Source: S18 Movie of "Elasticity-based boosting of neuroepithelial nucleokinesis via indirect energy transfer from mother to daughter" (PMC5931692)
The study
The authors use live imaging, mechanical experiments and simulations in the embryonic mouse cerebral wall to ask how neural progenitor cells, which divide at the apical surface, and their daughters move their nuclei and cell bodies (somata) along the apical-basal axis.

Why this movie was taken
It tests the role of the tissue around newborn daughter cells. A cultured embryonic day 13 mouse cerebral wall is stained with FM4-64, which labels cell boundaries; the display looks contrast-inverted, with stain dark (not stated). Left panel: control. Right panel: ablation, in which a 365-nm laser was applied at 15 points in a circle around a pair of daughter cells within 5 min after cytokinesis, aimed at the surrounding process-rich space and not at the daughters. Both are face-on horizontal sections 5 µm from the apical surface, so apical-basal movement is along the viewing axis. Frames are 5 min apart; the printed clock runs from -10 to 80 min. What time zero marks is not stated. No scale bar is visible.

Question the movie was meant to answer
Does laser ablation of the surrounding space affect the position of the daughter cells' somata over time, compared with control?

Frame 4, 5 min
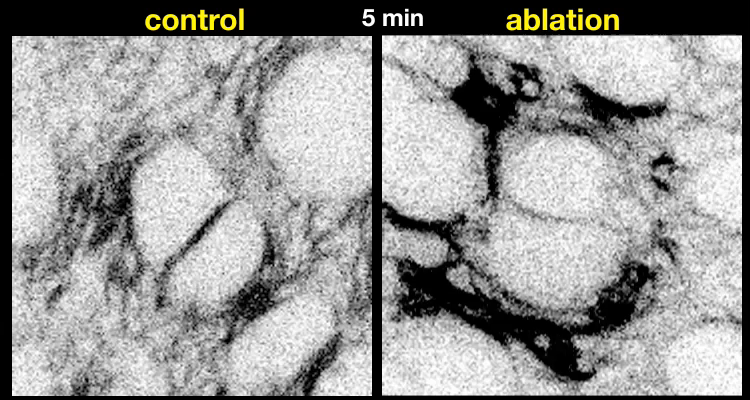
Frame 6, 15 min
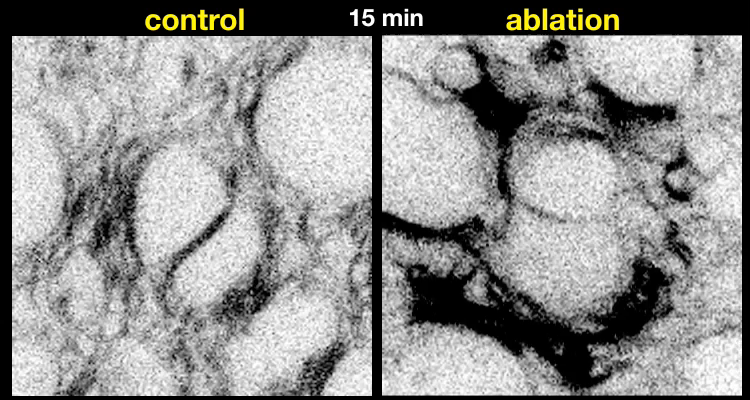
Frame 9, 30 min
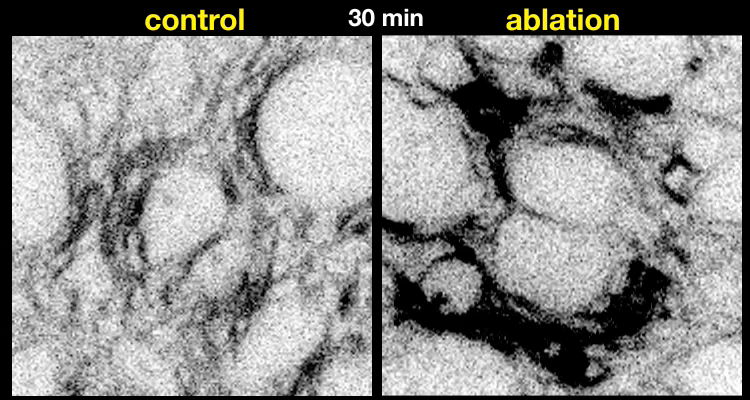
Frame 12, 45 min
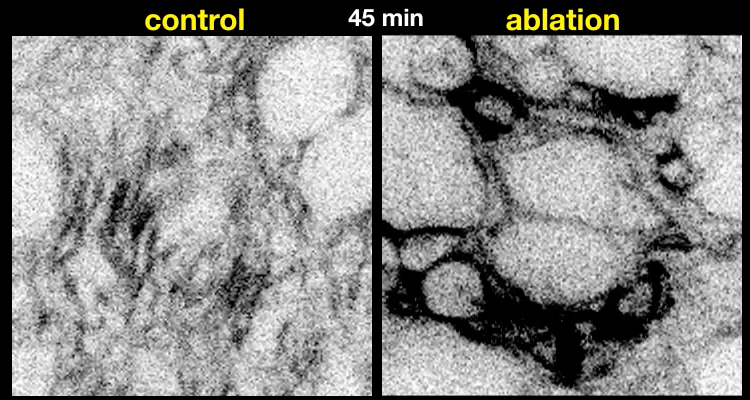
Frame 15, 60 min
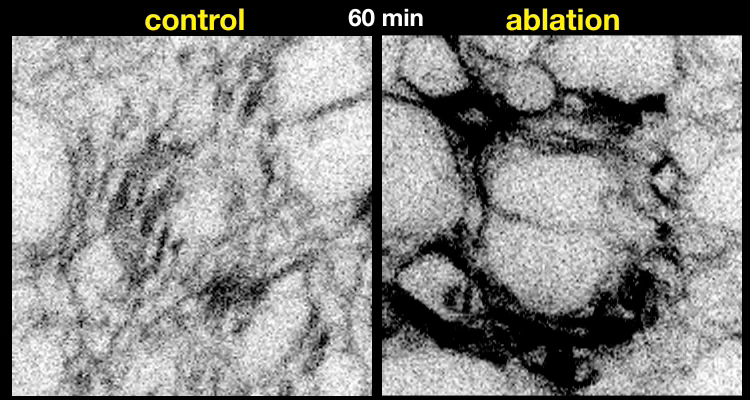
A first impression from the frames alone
Daughters inside the damaged ring stay near the apical surface while control daughters leave. The smaller control daughter can no longer be distinguished by 40 min, and its sibling shrinks to a small pale profile by 60 min. Both ablated daughters keep substantial sections through 75 min. A progenitor beside the control pair divides at this level at 45-50 min, which argues against focal drift there. The retention fits loss of a push from surrounding processes. Photodamage to the daughters' own motility, loss of passive support, or blockage by debris fit as well. There is one pair per condition and no direct view of the apical-basal axis.

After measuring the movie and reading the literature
Newborn brain cells stay inside a laser-damaged ring
In this one laser-damaged pair of newborn brain progenitor cells, both daughters still filled the imaging plane near the inner surface 75 minutes later, while both daughters of the one undamaged pair shrank in that plane, which is the result the authors themselves published; why the damaged pair stays is not tested here.

What cannot be decided comes first. The files contain one ablated pair, no depth view, no equal-dose laser control away from a pair and no marker of daughter health. Why the daughters stay is therefore untested here.

In the embryonic mouse cerebral wall, progenitors divide at the inner (apical) surface and daughters normally move outward. The movie asks whether they still leave when the packed processes around them are destroyed. The first reader saw correctly: 2 of 2 ablated daughters keep large sections, at 96% and 70% of the start, at 75 min. In the one control pair the smaller daughter falls from about 7,900 to 1,300 px^2 by 35 min, and its sister from 7,400 to 2,200 by 60 min. Later control contours match decoy seeds placed in plain tissue, so the sister's pale late profile, visible by eye, cannot be measured. The damaged panel labelled 80 min is a copy of 75 min.

A neighbour dividing in the control plane argues against gross focus loss there; the damaged panel lacks as good a check. Three untreated movies show the usual exit. The only other ring-ablation movie is the same pair.

The paper reports this result for this very movie: 5 of 5 ablated pairs without departure in 80 min, against an early departure in 5 of 5 controls. Both sisters had left in only 4 of 5 controls by then, as one appears at about 90 min. It is thus not new.

The authors infer that a compressed surround normally squeezes daughters outward. Faster exit under compression supports that idea. It does not exclude injury in the ring experiment. Dense debris abuts the lower daughter, and interiors darken, though neighbours darken as well. Large neighbours stay undivided for 85 min, though one control neighbour stays too. Myosin inhibition alone slows exit, and a directly ablated soma can keep a continuous membrane, so intact outlines are weak evidence of health. Sections also narrow before nuclei move, so what the movie shows most directly is failed narrowing at 5 um.

I put true retention at 0.85 and loss of elastic push as its main cause at 0.4. Off-target ablation with z-stacks and a viability marker would decide. The finding is real, published and ordinary for this source.

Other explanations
1. Injury or stress impairs the daughters' own motility, about 0.3. For: damaged material abuts the lower daughter; its interior darkens most; blebbistatin alone slows early exit, p = 0.040 and 0.015. In S2D, a soma ablated directly shrank without losing plasma-membrane continuity, so an intact outline does not prove health. Against: darkening is shared with neighbours, and neither daughter shows the rapid collapse of a directly hit soma.

2. Debris, lost anchorage or a blocked basal path, about 0.15. For: dense material persists beside the pair to 75 min and forms within minutes. No z view tests it.

3. General local arrest, overlapping with 1. For: large left and bottom neighbours stay undivided for about 85 min. Against: a control neighbour also stays in plane throughout.

4. Focal drift or local apical collapse, about 0.1. Many ablation-panel profiles stay sharp, but no independent depth marker exists. Soma ablation can push material through the apical surface, so local geometry can change after laser damage.

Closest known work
Nearest is the source, PMC5931692 (opened): same experiment, same conclusion. Nothing biological is left as new; only the cautions (duplicated final ablation frame, one late control sibling past 80 min) are mine.
PMC7538155 (opened, passages): zebrafish retina; newborn nuclei move abruptly basally and it cites the source on direct collisions; no surround ablation in the passages read.
PMC4309187 (opened, passages): same group's review; ablation and slicing as stress-release tests and passive basal movement; no surround ablation of daughters in the passages read.
PMC5122735 (opened, passages): apical-surface ablation in mouse and ferret, testing tension, not nuclear exit.
PMC7892903 (opened, passages): cites the source for apical concavity.
PMC2791877 (abstract opening only): actomyosin as main driver in zebrafish retina; relevant to the intrinsic rival.

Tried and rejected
Global threshold segmentation for late ablation frames (darkened interior). The claim that the control upper daughter keeps a third of its area (decoy seeds give the same area and contrast). Interior darkening as proof of membrane damage (neighbours darken too). Low whole-panel change as proof of arrest (static debris). S19 as a repeat (same pair). Retention to 80 min in this movie (copied last frame). Intact outline as proof of healthy daughters (S2D).

